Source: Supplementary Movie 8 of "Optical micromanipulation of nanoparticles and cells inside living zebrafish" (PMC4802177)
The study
The authors inject small particles into the blood of living, anaesthetised zebrafish larvae and use an infrared laser trap (1,064 nm) on particles or cells inside the fish, while imaging by confocal or transmission microscopy.

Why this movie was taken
It is an example of using the trap together with confocal fluorescence in a transgenic line with a labelled cell type. The larva is most likely Tg(fli1:EGFP), in which endothelial cells are green. Red marks injected fluorescent polystyrene particles, probably the 840 nm far-red ones. Single panel, 512 by 512 pixels. The trap itself is not visible as a colour. No clock or scale bar is visible in the two frames checked, and frame interval and duration are not stated.

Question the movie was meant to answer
How do the red particles behave, relative to the green cells and to each other, when the laser trap is applied to one of them?

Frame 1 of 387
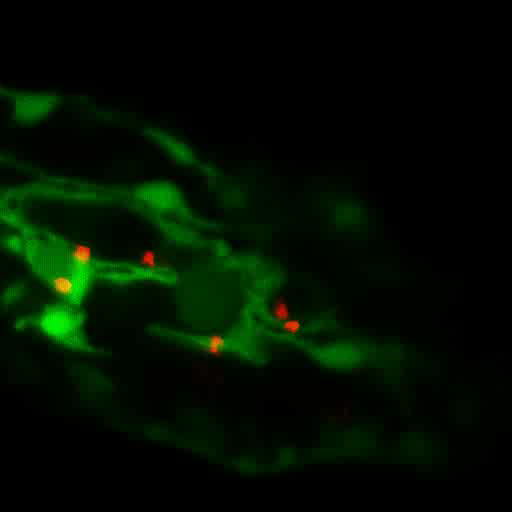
The frame shows what is most likely a network of small blood vessels in a living zebrafish larva, built by endothelial cells expressing EGFP from the fli1 promoter. The cells stretch into thin sheets and paired strands that probably line narrow channels, and they thicken where the nucleus bulges or where branches meet. Unlabelled blood plasma and cells, or tissue between vessels, would account for the dark spaces; one optical section cannot always tell these apart. A large, weakly fluorescent round area enclosed by brighter walls could be a low-expressing cell or an out-of-focus surface.

Injected particles normally travel with the blood until they adhere to the vessel wall or are taken up. In other zebrafish work, scavenger endothelial cells of the caudal vein and resident macrophages dominate nanoparticle clearance (PMC9665412). The trap pulls a particle toward its focus, so it can test whether that particle is free, tethered to a cell or held inside one.

Here, about six particles or small clusters lie against or close to the endothelium. Two overlap a strongly labelled cell region, one sits on a lower strand and one lies just beside a thin strand. Two lie close together near a branch, one on a labelled strand and the other in the dark space beside it. Overlap alone cannot separate adhesion from uptake. The particle in the dark space already has a faint extension away from its neighbour, so it may be moving as the recording opens, but a single frame cannot show whether the trap is acting.

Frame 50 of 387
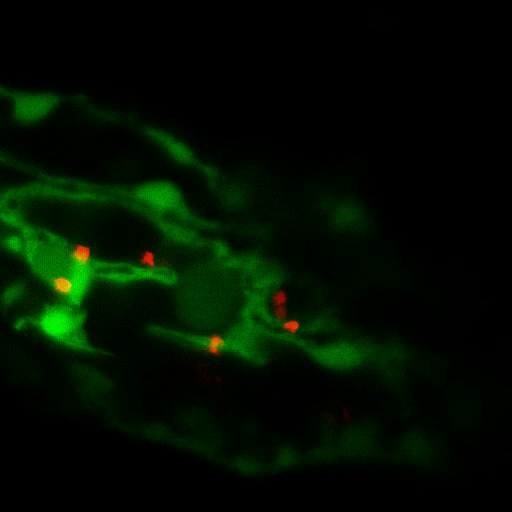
One particle of the pair near the branch is loosely held and moves away from its lower neighbour, while every other in-focus particle stays put. Its signal weakens in equal steps at the place beside the neighbour and strengthens in equal steps at a second place about 1.3 particle widths away, the far one now being brighter. Each site keeps its position, so this looks like one quick move shown through a running average of successive exposures rather than a slow stretch or a splitting cluster. The particle has therefore probably been at the far site for most of this interval.

Both sites lie in a dark rounded space bordered by thinly labelled endothelium, probably a vessel cut across, and close to its wall. The particle shows little overlap with the label, so it is probably in plasma or in an unlabelled cell rather than inside an endothelial cell.

The trap is the likeliest cause, because only this signal moves and flow or drift should also affect other loose particles or the tissue. Its focus is invisible, however, so movement by an unlabelled cell such as a macrophage remains possible.

The neighbour, which sits on the labelled wall, is not dragged along, so the two are not rigidly joined. The endothelial strand beside them does not bend, so there is no sign of a strong tether to it. Particles that stay still may be adherent or internalised, but they may simply be outside the trap's reach.

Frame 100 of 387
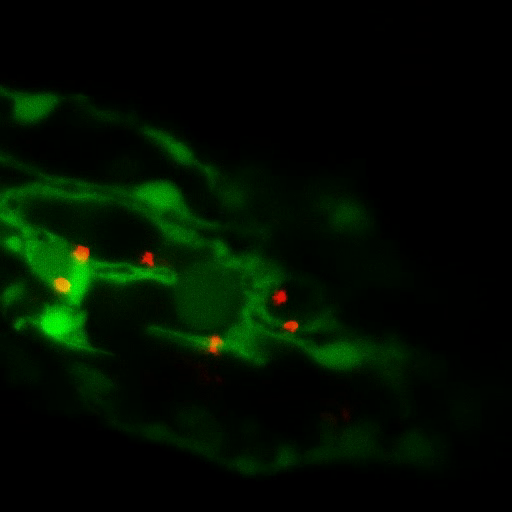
The loosely held particle has now replaced its old position completely, leaving its place beside the lower neighbour and settling about 1.3 particle widths away inside the dark rounded space. Its signal at the old site fades to nothing while the new site brightens into one compact spot. This favours one particle, or one tight cluster, changing position, although a second particle leaving focus is not excluded. The remaining exchange keeps the same even pace, as expected when the last exposures from before the move drop out of a running average, so it does not measure the particle's speed.

The trap probably pulled the particle and may still be holding it, but re-adhesion to the wall would look the same. The neighbour and adjacent endothelium again stay in place, so any link to them was weak, slack or already broken. The other particles also remain still, which argues against general flow or rapid tissue drift.

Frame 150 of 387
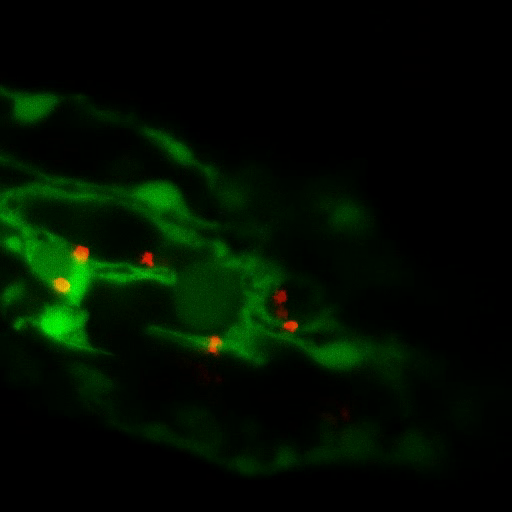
The loosely held particle goes back toward its lower neighbour, so its first displacement was reversible. It stays compact at the far site for about the first half of the interval. A faint second signal then appears beside the neighbour and strengthens in even steps while the far one dims, without either site shifting. This mirrors the outward move and again looks like a quick jump shown through averaged exposures, so the particle need not have split and was probably back near its neighbour soon after mid-interval.

The return weakens the idea that the particle had re-adhered firmly to the vessel wall. The trap focus has probably been moved back, carrying the particle with it. Alternatively, the trap let go and an elastic tether or local fluid motion returned it. Steady one-way flow fits poorly with a reversal.

The neighbour, the other in-focus particles and the nearby endothelium stay in place, so the force remains local and no strong coupling to them is visible. Farther away, a strongly labelled cell below the one carrying two particles begins to change: its compact bright centre dims slightly while one side brightens. It lies well away from the moving particle, so the two events are not obviously linked.

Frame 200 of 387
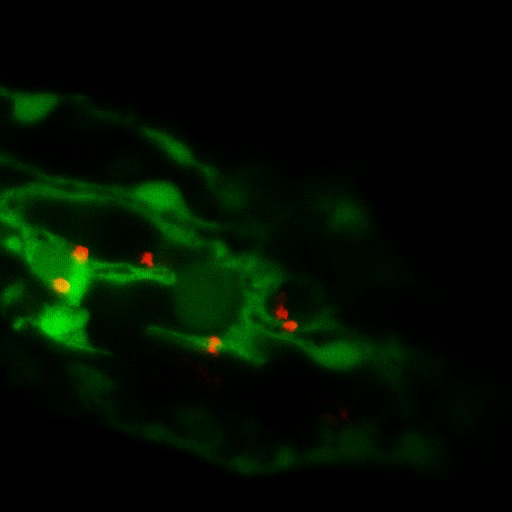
The loosely held particle is now seen almost entirely at its original place beside the lower neighbour, which supports a reversible displacement. Its signal there strengthens steadily while the far one fades to a faint trace, and neither site shifts. The reciprocal exchange fits one particle or tight cluster shown in averaged images better than two particles independently entering and leaving focus. The even pace of the fade therefore does not measure the particle's speed.

Returning to the same place suggests that the operator is stepping the trap between two positions, although recoil on a tether after release would end there too. A particle that can go out and back is not firmly stuck at either site, but this does not show whether it is free in plasma or inside a soft compartment of an unlabelled cell.

The neighbour is not pushed as the particle comes back beside it, so it is probably anchored more firmly. The adjacent endothelium and other in-focus particles also stay still. The distant, strongly labelled cell keeps changing, its centre dimming while a bulge grows on one side. Labelled cytoplasm is probably shifting within it, or the whole cell body is turning or sliding.

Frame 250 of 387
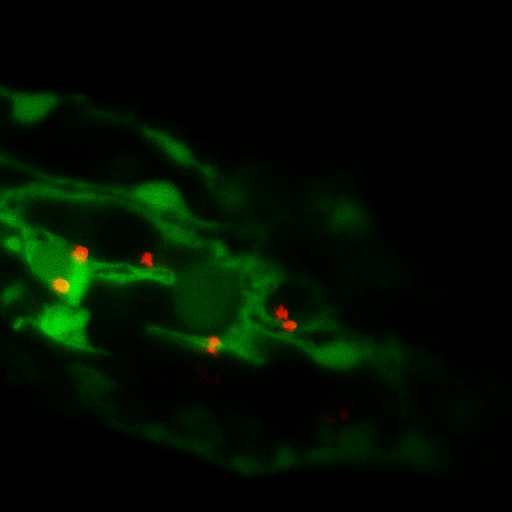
The loosely held particle completes its return and then rests beside its lower neighbour. The last trace at the far site disappears within about the first third of the interval, and the particle then keeps its position. The complete loss of the far signal strengthens the reading of one particle or tight cluster that moved out and back.

A free submicron particle in plasma would normally drift by Brownian motion or be swept away by flow, so something probably confines this one. The trap could be holding it there, or, with the trap off, weak adhesion to the endothelium or its neighbour, or a compartment of an unlabelled cell, could do so. The pause cannot tell these apart, and averaged images could hide small jitter.

The two particles remain distinct signals side by side, so contact or sticking between them is possible but unproven. The other in-focus particles and the adjacent endothelium show no visible response. The distant, strongly labelled cell continues to redistribute its fluorescence from its centre into the bulge at a similar pace while the particle rests, so that change does not follow the particle's movement.

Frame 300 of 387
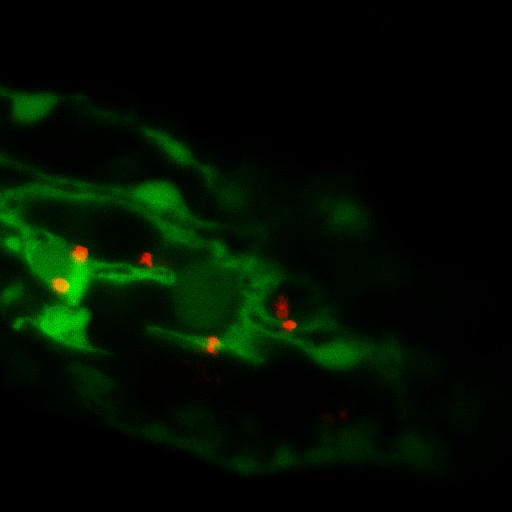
The loosely held particle is setting out again, leaving its lower neighbour for a second time in nearly the same direction inside the dark rounded space. From early in the interval its signal extends away from the neighbour, and by the end it is dimmer and elongated, with light spread between the old position and a site about one particle width beyond it. That site is closer than the first outer one. The earliest light appears only partway out and a little to one side, so this move may have taken a few exposures rather than one jump.

A second outward move strengthens the idea that the operator is moving the trap back and forth, because a passive recoil would not explain it. Repeated probing by an unlabelled cell or pulsing fluid remains possible. The dimming probably reflects signal shared between two positions in averaged images, though some tilt out of focus could add to it.

The neighbour again stays behind, so resting side by side did not bond the two strongly. The adjacent endothelium and the other in-focus particles show no response, while the distant labelled cell goes on broadening.

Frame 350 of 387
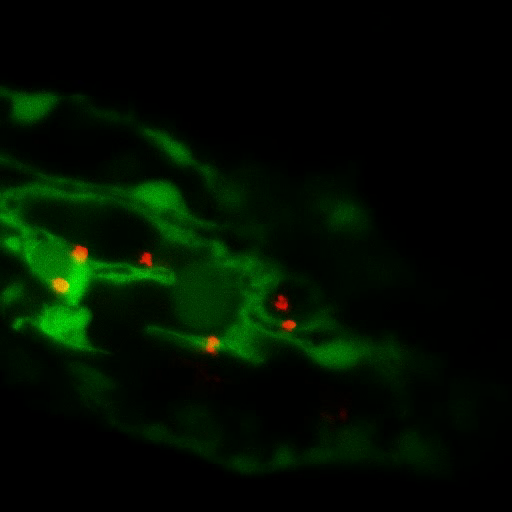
The loosely held particle completes its second move away from its lower neighbour, so whatever holds it near that neighbour yields repeatedly. Light at the near position fades through the interval until a compact, slightly lobed signal remains about one particle width from where it had rested, with a clear gap between it and the neighbour. The excursion is roughly a quarter shorter than the first. The lobed outline would suit a small cluster moving as a unit.

Two similar outward moves with a return between them make deliberate stepping of the trap the best explanation, although the unseen focus leaves repeated pulling by an unlabelled cell possible. The particle ends in the same dark, rounded space with a thin endothelial border, slightly clear of the brighter wall. It may be moving within a vessel lumen, or inside an unlabelled cell there.

The neighbour again stays behind, and the adjacent endothelium and other in-focus particles do not shift with it, so the force remains local. The distant labelled cell keeps its bulge and now changes more slowly.

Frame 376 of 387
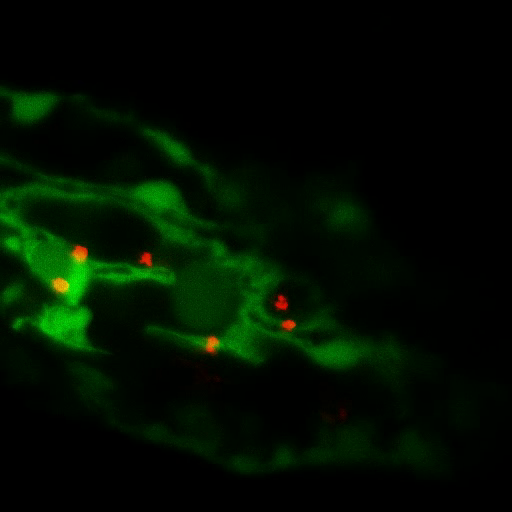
The loosely held particle stays at its far site, inside the dark rounded space and clear of its lower neighbour by somewhat less than one particle width, with no return or further advance. Something therefore holds it there. The likeliest holder is the trap, kept at its outer position, because an elastic tether strong enough to cause the earlier return should pull the particle back once released. Weak adhesion out of the focal plane, or confinement inside an unlabelled cell, could also keep it there.

The signal keeps the same lobed outline and orientation, which suits a small cluster held without tumbling. Because this interval adds only two new images, each averaged over several exposures, small jitter or brief excursions could be missed.

The neighbour, the other in-focus particles and the adjacent endothelium also keep their relative places, and the distant labelled cell stays broadened. Across the movie, only one particle signal moved relative to its surroundings, out, back and out again, without dragging its neighbour or bending the vessel wall. Whether the still particles are adherent or internalised remains untested, since nothing shows that the trap was applied to them.

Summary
Endothelial cells, probably expressing EGFP from the fli1 promoter, form thin walls that probably enclose small vessels. In other zebrafish work, scavenger endothelial cells and macrophages dominate nanoparticle clearance (PMC9665412); the trap can test how firmly one particle is held. Here, one particle or tight cluster in a dark rounded space was loosely held beside a lower neighbour on the labelled wall. It was already leaving as the recording opened, and by frame 100 its signal lay wholly at a site about 1.3 particle widths away. It began to reappear beside the neighbour near frame 125, was wholly back by about 213 and rested. It set out again between about 250 and 263 and was displaced by about one width at 350 and 376, nearer the neighbour than the first time. The file holds only about 31 different images, and each behaves like a running average of about eight exposures. The slow cross-fades are therefore display lag: the first two moves were probably quick jumps and the third took a few exposures. No exposure time is given, so speed in real units cannot be measured. The other in-focus particles moved only with a slow shared tissue drift, at most about a quarter of a particle width.

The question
This movie answers the question partly. One particle signal moves out, back and out again, separating from its neighbour without dragging it or bending the adjacent endothelium. Strong coupling to either is therefore unlikely, although a slack or soft tether remains possible. Trapping is the best explanation because the movement is local, stepwise and reversible. A companion movie from the same study shows a similar pattern, one particle taken away from a labelled cell and back more than once while a second stays put. The focus and its on/off times are invisible, so pulling by an unlabelled cell is not excluded. The movie cannot show whether the moving particle is free in plasma or inside such a cell, or whether the still particles are adherent, internalised or simply untrapped.

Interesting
First, a strongly labelled cell far from the moving particle changes shape. From about frame 100 its compact centre gradually dims, by roughly a fifth overall, while a bulge on one side nearly doubles in brightness; the change slows after about frame 325. Its total fluorescence hardly changes and its neighbours do not change in this way, so redistribution within a moving cell is likelier than bleaching or a general focus shift. It could be endothelial remodelling or a labelled blood-lineage cell. The change continues while the particle rests, so no link to its movement is visible. Z-stacks with a macrophage reporter, with and without the laser, would test it.

Second, the moving particle stays within one dark rounded space that a thin labelled border almost encircles, with little overlap with the label. A vessel lumen is the likeliest reading, with moderate confidence; an unlabelled phagocyte inside it is not excluded. A plasma dye plus macrophage and membrane reporters would distinguish them.

Third, several particle signals look lobed and large beside the cell bodies, suggesting clusters, perhaps gathered in endosomes. Confidence is moderate for clustering, low for uptake. Calibrated high-resolution stacks with a lysosome marker would test both.

